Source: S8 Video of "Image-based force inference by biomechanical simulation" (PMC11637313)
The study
The authors infer forces in early C. elegans embryos from cell shapes using mechanical simulations, and use laser cuts of the actomyosin cortex as an independent measurement of cell surface tension.

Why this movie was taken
It is one example (sample 220927-E3) of the laser-cutting experiments, aimed at the cell ABpl. The paper's cuts at the 7-cell stage were timed between the EMS and P2 divisions. The live embryo (strain RJ012, no mutant or drug treatment described) is mounted and compressed to 20 µm. Red is F-actin (Lifeact::mKate2); green is non-muscle myosin (NMY-2::GFP). A single confocal slice focused on the cortex is filmed. A pulsed 355 nm laser is applied for 500 ms along a 5 µm line; the focus is briefly shifted during the cut. The cut's frame, position and direction in this sample are not stated. Single panel, 26 µm wide, 0.82 s per frame, 50 frames (about 40 s); no printed clock.

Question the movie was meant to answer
Does the actin and myosin cortex of ABpl change after a local laser cut, and if so where, in which direction and how fast?

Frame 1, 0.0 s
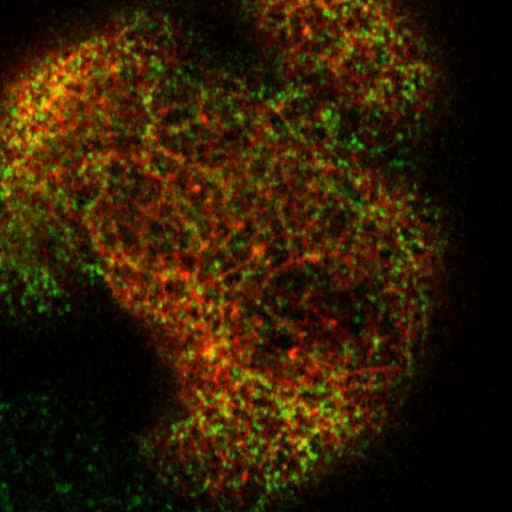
The cell cortex is a thin actin meshwork under the plasma membrane, crosslinked and pulled on by non-muscle myosin II minifilaments. Because it is tied to the membrane and resists stretching, myosin pulling puts the whole surface under tension, which helps set cell shape and contacts in the early embryo. The laser cut tests this tension in ABpl: severing filaments locally should let the surrounding network recoil, at an initial speed that reflects tension divided by drag. Any later refilling would report actin assembly and myosin recruitment, a slower repair process.

At this moment the network appears continuous, with no clear linear gap or recoiled edge, so the cortex is probably still uncut. The large central cell, probably ABpl, carries a mesh of Lifeact-marked filaments and bundles studded with NMY-2 puncta, as expected for a contractile cortex. The network is uneven: actin is dense along the cell's concave flank, NMY-2 is richer toward one end, and between them lies a sparser patch several micrometres wide, still crossed by thin filaments. That patch may be natural patchiness or cortex curving out of the focal slice, and it must not be mistaken later for a wound. Neighbouring cells show similarly punctate cortices.

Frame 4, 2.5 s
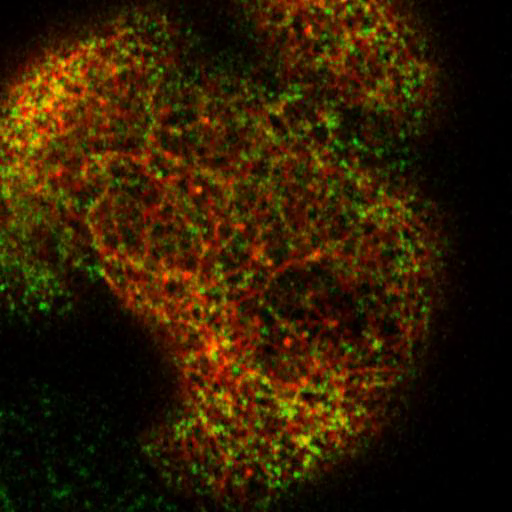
The cortex is still uncut, turning over under tension while the whole network slides slowly and together. No linear gap opens and no front of filaments and myosin moves apart, as expected after severing. In the NMY-2-rich end of the presumed ABpl, the larger myosin clusters keep their arrangement while the finer puncta around them flicker. Clusters, actin knot and distant filaments all shift about 0.1 µm away from the concave flank in 2.5 s, roughly 0.04 µm/s. Such a shared movement fits a gentle cortical flow; flow has been noted in some ABpl cells before (PMC8484649), though a slight shift of the embryo could add to it.

The sparse patch, already present at the start, is the most changeable region. Its thin filaments rearrange, an arc of actin along its border becomes more continuous, and one actin punctum shifts about 0.6 µm toward its interior. Because neighbouring landmarks hardly follow, this looks like local remodelling or a mobile actin structure rather than recoil. Filament assembly, disassembly or bundling could all sharpen the arc; slight focus changes could contribute. These movements set the background against which any cut response must stand out.

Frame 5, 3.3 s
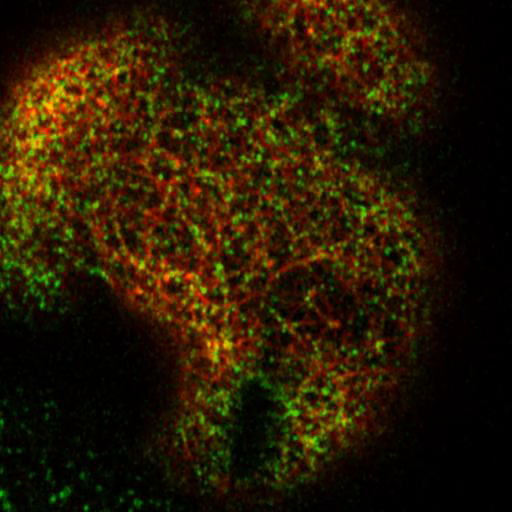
The cortex of the presumed ABpl has now been cut, in its NMY-2-rich end, and it recoils on both sides. Within one 0.8 s interval, a continuous network gives way to a gap about 5 µm long and 2.5 µm wide, lacking both Lifeact and NMY-2 and matching the length of the laser line. The natural sparse patch nearby remains separate.

The clusters flanking the gap, each about 2 µm from its middle, part at right angles to the cut by 0.4 µm; allowing for the slow shared flow, each margin springs back by about 0.2 µm. Equally spaced points elsewhere in the cell do not separate, so this is release of pre-existing tension. Averaged over the interval, each margin moves at about 0.25 µm/s, several times the background flow and a lower bound on the first speed. Most of the gap's width is still material destroyed or bleached by the laser.

Lifeact is lost more widely than NMY-2, in a fringe reaching about 1.5 µm beyond the gap, leaving NMY-2-dominated margins. ABpr and zygote cuts show the same fringe, so it belongs to cutting rather than to this cell; actin loss and mKate2 bleaching both remain possible. The outlines of uncut neighbours shrink in the same interval, so the focal plane has also shifted and apparent losses at cell edges are not a response.

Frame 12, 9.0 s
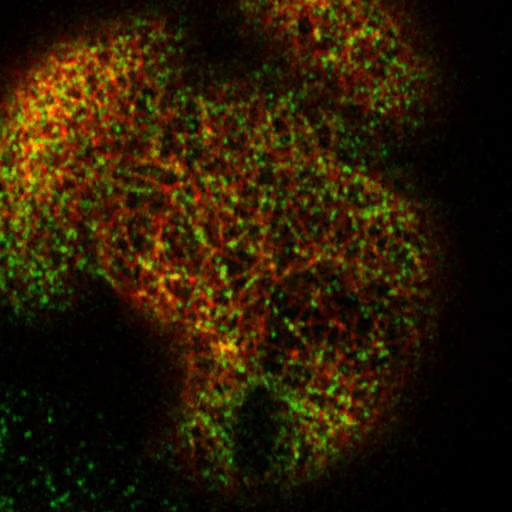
The recoiling margins have slowed to a standstill after several more seconds of creep. The clusters flanking the gap, 0.4 µm further apart in the first frame after cutting, reach about 0.65 to 0.7 µm by 8.2 to 9.0 s and then stop separating. Roughly 60% of the opening was therefore immediate and the rest relaxed over about 5 s, as expected if an elastic, myosin-tensed network pulls against internal and surrounding drag. In E-cell cuts, maximal opening likewise came after 3 to 5 s (PMC8484649).

The visible gap stays about 5 by 2.5 µm and rounds toward an oval, because its end nearest the sparse patch already regains faint NMY-2 and Lifeact and draws in by about 0.4 µm. The actin knot moves about 0.3 µm, carried by the same slow flow as the rest of the cell. NMY-2 still dominates the margin, partly as short streaks along it, but builds no bright ring. Lifeact remains depleted there; if bound Lifeact exchanges quickly, as is usually assumed, this favours real actin loss without proving it.

About 14 µm away, parallel NMY-2 and actin streaks become clearer by 9.0 s. At that distance this is probably ordinary cortical remodelling rather than a response to the cut.

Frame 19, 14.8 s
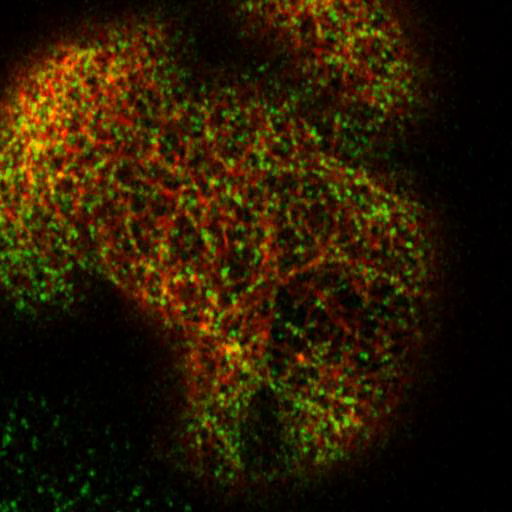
The cut cortex is now beginning to refill, slowly and without a contractile burst. The gap narrows from about 2.7 to 2.3 µm, but the flanking clusters draw together by only about 0.05 µm, so the edges are mostly filling in rather than being pulled shut. Filling is furthest along at the end nearest the sparse patch, where both markers reach roughly 40% of the flanking level. In the middle of the gap, faint Lifeact has risen steadily since about 8 to 9 s, while NMY-2 has hardly changed. Actin may therefore return before or alongside myosin, which would suit new filaments giving minifilaments something to bind, although no organised mesh is visible and haze from a slightly different depth could add to the Lifeact signal.

Lifeact also recovers along the margin facing the concave flank, and less on the opposite one. NMY-2 streaks along the margin break up into puncta, and no purse-string ring forms.

The knot, distant myosin clusters and both margins all move about 0.25 µm away from the concave flank, continuing the cell-wide flow seen before the cut rather than converging on the wound. The actin bundle bordering the natural sparse patch becomes more distinct, while the distant parallel streaks disperse, which fits ordinary turnover.

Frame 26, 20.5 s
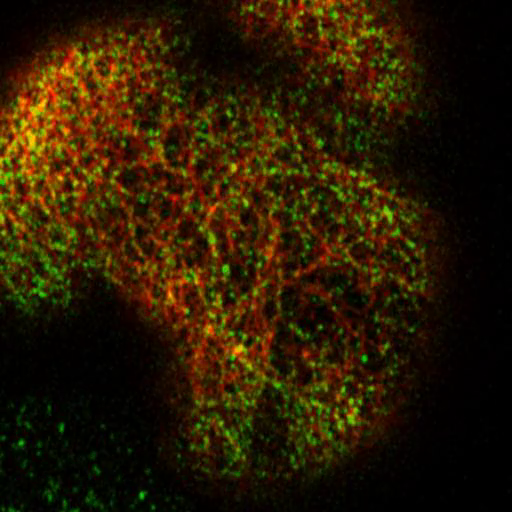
The cut cortex is healing mainly by rebuilding in place, and a purse-string pulling the gap shut looks increasingly unlikely. NMY-2 puncta and Lifeact now occupy the end of the gap nearest the sparse patch at about half or more of the flanking level and encroach from both sides, leaving a hazy remnant roughly 2 µm wide and about 3 µm long toward the cell's outer end. The new signal in both markers is becoming textured and spans the former edge, which supports sparse new cortex over out-of-focus haze, though it is not yet a continuous mesh. Assembly of actin beneath the membrane and binding of myosin from the cytoplasm would explain this. The margins draw together by less than 0.1 µm while the actin knot and the clusters on both sides of the gap all ride the same slow flow, by about 0.25 µm, so no inward flow supplies the material.

Away from the wound, actin gathers into more distinct bundles that meet at the sparse patch's border. This probably reflects ongoing crosslinking and myosin-driven bundling; a link to the cut is not evident.

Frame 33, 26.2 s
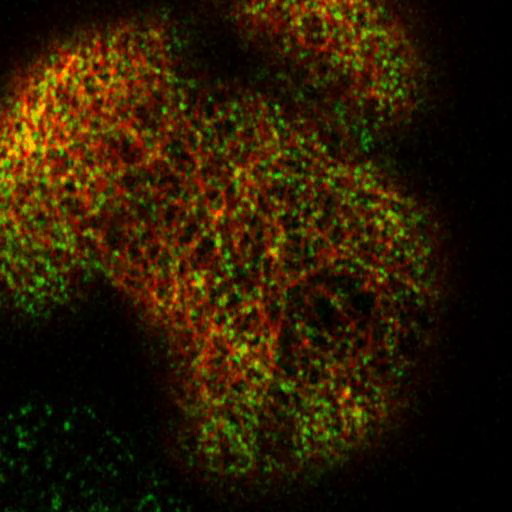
The cut cortex keeps refilling in place, progressing from the end nearest the sparse patch toward the outer end of the gap. Lifeact in the gap reaches roughly 50 to 60% of the flanking level along its length. NMY-2 lags in the outer half, at about a third, but its clusters brighten at the end nearest the patch. Actin cover is thus restored more evenly than its motors. The actin knot, the margins and the myosin-rich cluster beyond the gap again move together by about 0.25 µm, and the margins barely converge, so local actin assembly and myosin binding remain likelier than inward flow. Still no NMY-2 ring forms.

The diagonal actin bundle that joined the arc at the sparse patch's border loses contrast, but the strands along the border nearest the wound persist. Bundles are therefore being rearranged rather than lost wholesale, although slight focus changes may alter their contrast. A thin actin arc still borders the patch.

Inside the patch, two rounded voids about 1 µm across become clear by 24.6 s and persist. They may be open meshes, or yolk granules or other organelles just beneath thin cortex; their distance from the cut argues against new wounds.

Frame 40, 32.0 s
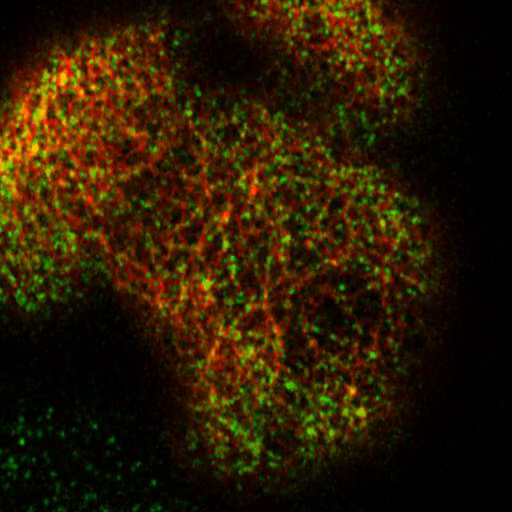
Actin has largely re-covered the cut in the half nearest the sparse patch, while myosin still marks where the wound was. At 32.0 s Lifeact in that half is about 70 to 85% of the flanking level and has the texture of a mesh; toward the outer end it is about 60 to 70%. NMY-2 is also well restored near the patch but stays at about a third in the outer part, so a dim strip about 2 µm wide remains between the two NMY-2-rich margins. Myosin presumably binds slowly or unevenly to the new actin. NMY-2 does not gather into a ring. The actin knot, both margins and clusters beyond the cut shift the same way by about 0.3 µm, and the margins draw together by less than 0.1 µm. This is the same cell-wide cortical flow as before the cut rather than closure of the wound.

The persisting strands beside the sparse patch condense into a distinct branched cable, strongest from about 28.7 s, and bright actin foci sharpen farther from the cut. Ongoing assembly and crosslinking would explain this, although small focus changes could exaggerate it. The two voids in the patch lose their sharp outlines by 31 to 32 s, and an NMY-2 punctum stands out near them; mesh remodelling or organelle movement beneath could explain this, and neither looks like a wound.

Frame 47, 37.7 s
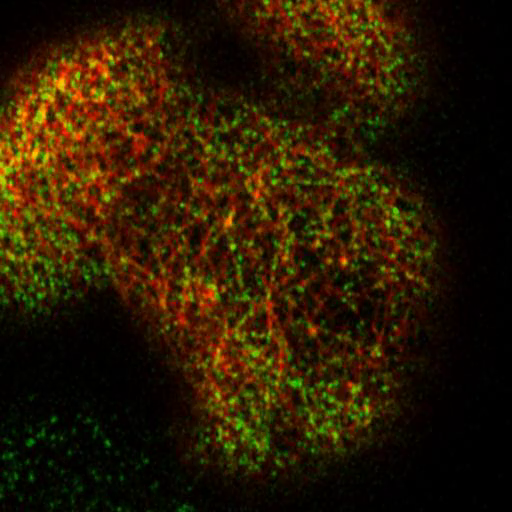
The cut cortex of the presumed ABpl is mostly re-covered by actin about 34 s after cutting, but its myosin is only partly replaced. In the half of the gap nearest the sparse patch, Lifeact forms a mesh at nearly 90% of the flanking level and NMY-2 ranges from about two thirds to fully restored. In the outer part a patch roughly 2 µm across keeps only sparse NMY-2 puncta and thinner Lifeact, and no NMY-2 ring forms. Both margins, the actin cable and the clusters across the cut shift together by about 0.3 µm, so the cortex is still flowing as a whole rather than closing. Severing took less than 0.8 s; local reassembly of actin and myosin clearly takes tens of seconds.

Away from the cut, the cable beside the sparse patch persists, and from 34.4 s NMY-2 streaks line up along its extension, probably as minifilaments bind aligned actin. The actin arc bordering the patch breaks up. Two Lifeact foci at the patch's edges brighten by 36.1 s; the one nearer the cut then moves about 0.45 µm into the patch within 1.6 s. Neighbouring NMY-2 does not follow, so this is probably local actin remodelling or a mobile actin structure, not delayed recoil.

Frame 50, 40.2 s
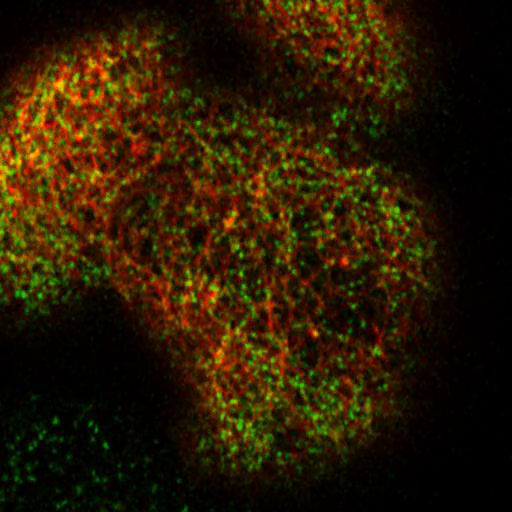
The cut cortex ends the movie nearly re-covered by actin but still marked by a myosin-poor scar, about 37 s after severing. Lifeact across the former gap is at about 90% of the flanking level near the sparse patch and about 70% toward the outer end. NMY-2 is restored only at the end nearest the patch and falls to about a third in the outer part. There is no contractile ring or new retraction. The margins have drawn together only about 0.3 µm since their widest separation, so most of the refilling must have come from local actin assembly and myosin binding. An earlier E-cell cut took about 25 s to repair (PMC8484649), so this one is somewhat slower in its myosin.

Elsewhere the network keeps turning over. In the last frame the actin cable beside the sparse patch looks shorter and more broken, and the NMY-2 alignment along its extension becomes less clear, as expected if minifilaments and crosslinks detach, though one frame cannot exclude a slight focus change. The two Lifeact foci persist, and the one nearer the cut has nearly stopped, so its jump was not sustained. Beside the neighbouring cell, fine curved filaments outline a dim area about 3 µm across at 40.2 s; seen clearly in only one frame, they may reflect remodelling or the same focus effect.

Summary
The cell cortex is an actin meshwork under the plasma membrane, kept under tension by non-muscle myosin II. Until 2.5 s the network of the presumed ABpl turned over while sliding slowly away from its concave flank. By 3.3 s the laser had opened a gap about 5 µm long and 2.5 µm wide in its NMY-2-rich end. Both margins recoiled, parting by 0.4 µm within that interval and by about 0.65 to 0.7 µm by 8 to 9 s. Most of the gap's width was therefore destroyed or bleached material, with recoil adding to it.

From about 8 to 9 s Lifeact, and then more clearly NMY-2, refilled the gap, starting at the end nearest the sparse patch. The margins closed by only about 0.3 µm and no myosin ring or inward flow appeared, so local actin assembly and myosin binding probably did most of the repair. At 40.2 s Lifeact had recovered to about 70 to 90% of its flanks, while a myosin-poor scar remained toward the outer end. Elsewhere, actin bundles kept rearranging and condensed into a cable beside the sparse patch, with no demonstrated link to the cut.

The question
Yes, the cortex changes, locally and at right angles to the cut. Comparing 2.5 s with 3.3 s shows both markers lost, Lifeact depleted about 1.5 µm beyond the gap, and both margins displaced. Averaged over one interval, each margin moves at about 0.25 µm/s, roughly five times the cell-wide flow of 0.05 µm/s; points elsewhere do not separate. This is a lower bound on the initial speed, because the cut falls at an unknown moment within the interval. About 60% of the opening is immediate and the rest takes about 5 s. Refilling is slow, visible from 9 to 20.5 s and incomplete for NMY-2 at 40.2 s. Bleaching and a focal shift at the cut limit the reading, and one cut cannot establish ABpl's tension, which earlier cuts found to be lower than in MS or E (PMC8484649).

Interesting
1. Lifeact is lost farther from the cut than NMY-2 at 3.3 s and returns along the margins only partly by 40.2 s, mainly on the concave-flank side. ABpr and zygote cuts show the same fringe, so it is a general effect of cutting. Myosin may stay attached to a thinned actin network, or mKate2 may bleach more readily. Confidence: high for the imbalance, low for the cause. Test: swap the fluorophores and compare with bleaching that does not cut.

2. The whole cortex of the presumed ABpl slides about 1.8 µm away from its concave flank in 40 s, at a similar rate before and after the cut, while its opposite edge stays nearly fixed and neighbouring cortices move less than half as far. This looks like cortical flow, as noted in some ABpl cells before (PMC8484649), rather than a wound response. The cell's smaller footprint after 3.3 s is largely the focal shift, because uncut neighbours shrink too. Confidence: moderate. Test: image volumes with a membrane marker in cut and uncut embryos.

3. Refilling occurs without a purse-string, and actin returns more fully than myosin, so small cuts may be repaired by ordinary cortical turnover. Confidence: moderate. Test: acutely inhibit formin, Arp2/3 or myosin after cutting, and follow recovery for several minutes.

